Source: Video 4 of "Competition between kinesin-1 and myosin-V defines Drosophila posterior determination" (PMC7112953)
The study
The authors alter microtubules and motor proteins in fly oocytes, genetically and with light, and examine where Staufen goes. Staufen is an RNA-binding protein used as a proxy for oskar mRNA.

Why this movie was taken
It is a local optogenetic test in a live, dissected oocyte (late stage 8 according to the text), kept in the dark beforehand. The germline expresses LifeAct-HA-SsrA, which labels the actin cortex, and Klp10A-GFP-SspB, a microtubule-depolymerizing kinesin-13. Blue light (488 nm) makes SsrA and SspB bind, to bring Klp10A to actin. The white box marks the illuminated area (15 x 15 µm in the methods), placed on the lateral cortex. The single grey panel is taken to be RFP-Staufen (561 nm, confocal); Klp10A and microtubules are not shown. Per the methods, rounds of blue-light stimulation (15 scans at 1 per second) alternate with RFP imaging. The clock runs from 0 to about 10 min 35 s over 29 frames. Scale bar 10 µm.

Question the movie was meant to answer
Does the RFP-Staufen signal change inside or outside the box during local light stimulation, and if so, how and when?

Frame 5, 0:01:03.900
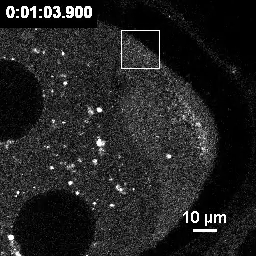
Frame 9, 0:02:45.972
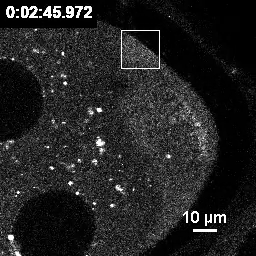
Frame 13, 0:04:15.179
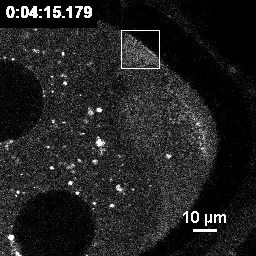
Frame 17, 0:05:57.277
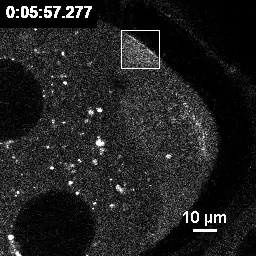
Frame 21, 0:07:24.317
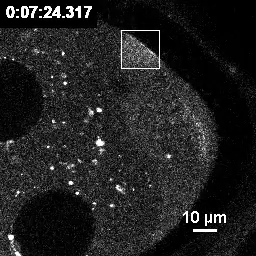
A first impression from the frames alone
The diffuse gain has a bright skirt and no visible depleted rim. The notes measure a 60-70% rise in the box that tapers outward over about 4 µm, and I see no dark rim in the neighbouring ooplasm. If slow material were captured from nearby by diffusion, the neighbours should be depleted (inference). A bright skirt suggests that signal is generated inside the box and leaks out, that microtubule loss extends past the box, or that fast transport brings RNPs from a distant, well-mixed pool. The sign of the skirt therefore separates classes of mechanism. The follicle-cell area in the same box stays dark, which argues against generic light-induced background but not against a change in germline GFP or RFP.

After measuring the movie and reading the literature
Staufen glow spills slightly past the lit box
When one patch of a fly egg cell is lit to remove its microtubules, Staufen signal rises through the patch and a few micrometres beyond it, with no drained rim seen in any of the four lit runs measured (two egg cells); in the one patch that could be followed in the dark the spill-over nearly stopped growing, which suggests, but does not prove, that the light switch reaches past the box.

What is not tested comes first. Nobody imaged Klp10A or microtubules together with Staufen across a box edge, and no Staufen was photoconverted. The cause of the skirt is therefore inferred, and the test that separates its causes rests on one patch in one oocyte.

The observation holds. A bright skirt with no resolved moat appears in 4 of 4 lit runs measured, in two oocytes. In the main movie the box nearly doubles while the rest of the oocyte fades. Relative to distant ooplasm in the same frames, the strip below the box is 28% brighter at the edge, 18% at about 1 um and back to baseline by about 3 um; random strips reach at most 11%. The other two sides of that box show it poorly. Video 5 and Video 6 boxes 1 and 3 show the same shape.

In Video 6 the third box lies away from the lateral cortex, and its centre brightens at once. Slow particles caught from next door would fill it from the edges and drain a rim; a capture-only model in two dimensions fails on both.

The reader's first alternative, a leak from inside, fits the lit phase roughly (D about 0.009 um2/s) but predicts spreading in the dark. In the one patch followed with its light off, the nearest skirt bin goes from a slope of 55 to -0.7 +/- 1.9, while the next bins keep a small, significant growth of 3-7. The dark fit is poor in absolute terms. So a minor leak is not excluded. Meanwhile box 3 saturates while its near skirt rises steadily, as a weakly activated zone should; its far skirt speeds up, which favours mobile iLID over a fixed light halo. Activated iLID is reported to extend past a lit region (PMC7735757), so I take the skirt as a probable, ordinary property of the tool.

A dye artefact is unlikely: light without Klp10A gives no gain, and light with Klp10A-GFP after colcemid gives almost none. Only the second control speaks to GFP.

The paper plots the gain inside the box, interior included (Fig. 4D, E); I found no profile outside it. A well-mixed supply pool would explain the missing moat, but far ooplasm falls beyond nurse-cell bleaching in three of four runs and rises in the fourth. Bulk trapping away from the cortex is the interesting remainder: one interior box, and one long-lived patch against another that had largely gone after 30 min in the dark.

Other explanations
1. Signal made or held in the box and slowly leaking out (reader's first option): about 18% as main cause. For: a source-plus-diffusion model fits box 3 roughly (D about 0.009 um2/s, rms 4.5), near the RNP estimate of about 0.5 um2/min derived from PMC13692671; small dark growth remains. Against: D=0.01 predicts dark spreading not seen in the one patch tested (rms 8.1 against 5.9 near D=0), and the model over-predicts the early skirt (4.1 and 10.2 against 3.1 and 7.7 at 0.3 um; 28 against 20 later).
2. Capture of slow particles from adjacent ooplasm: about 5%. Predicts a depleted rim and filling from the edges (D=0.02 um2/s: +3 at centre against +98 seen; best capture-only rms 19.6). Neither is seen. The test is two-dimensional; supply from above and below is untested.
3. GFP green-to-red conversion, bleed-through or RFP photoactivation: about 8%. The no-Klp10A control lacks GFP and cannot exclude it; the colcemid arm, with GFP and light, rises only slightly, and microtubule red signal in the box falls 12%. PMC4493561 detected no red EGFP with 488 nm alone and saw converted cytosolic GFP spread within minutes. Klp10A-GFP distribution under colcemid is not shown.
4. Blur, drift or bleaching: under 4%. The box-3 edge is sharp early and the skirt appears later; same-frame normalisation keeps it.

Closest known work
PMC7735757 (opened, passages; nearest): states from an earlier comparison that under prolonged local light activated iLID dimers extend some distance from the lit region, while Magnets stay confined. Same switch, same spill-over. Left as new: only that a downstream cargo signal in a fly oocyte shows a skirt of a few micrometres, without a drained rim.
PMC7112953 (source, opened): same movie; reports and plots the in-box gain only.
PMC13692671 (opened, passages; later preprint citing the shaving experiment as its own earlier work): Staufen photoconversion, cortical exchange and diffusion model; RNP diffusion across R about 40 um takes about 54 h. No optogenetic box profile in the passages read.
PMC4493561 (opened, passages): GFP red conversion, the artefact rival.
PMC10393062 (opened, passages): iLID off half-time about 20 s in HeLa cells.
PMC5688094 (search listing only): cytoplasmic motion in the oocyte.

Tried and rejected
Leak model: fits the lit phase roughly, fails the dark phase in 1 of 1 patch. Slow local capture: fails on centre filling and rim. Closed in-plane balance: inconclusive. In Video 6 box 1 the gain is 28-36% of visible oocyte signal but far ooplasm falls only 5-6% beyond nurse cell; in box 2 gain 15-17% with a 3% rise; in box 3 gain 22-25% with a 4-5% fall (only 736 far pixels); in the main movie gain and fall are both about 6%. Depth, display clipping and bleaching are unknown. Main-movie left profile: too little oocyte between box and nurse cell. Total excess around box 1 in the dark: inside fell from 120 to 85 thousand while outside rose from 18 to 31 thousand, but a background jump, other boxes and a small region confound it.

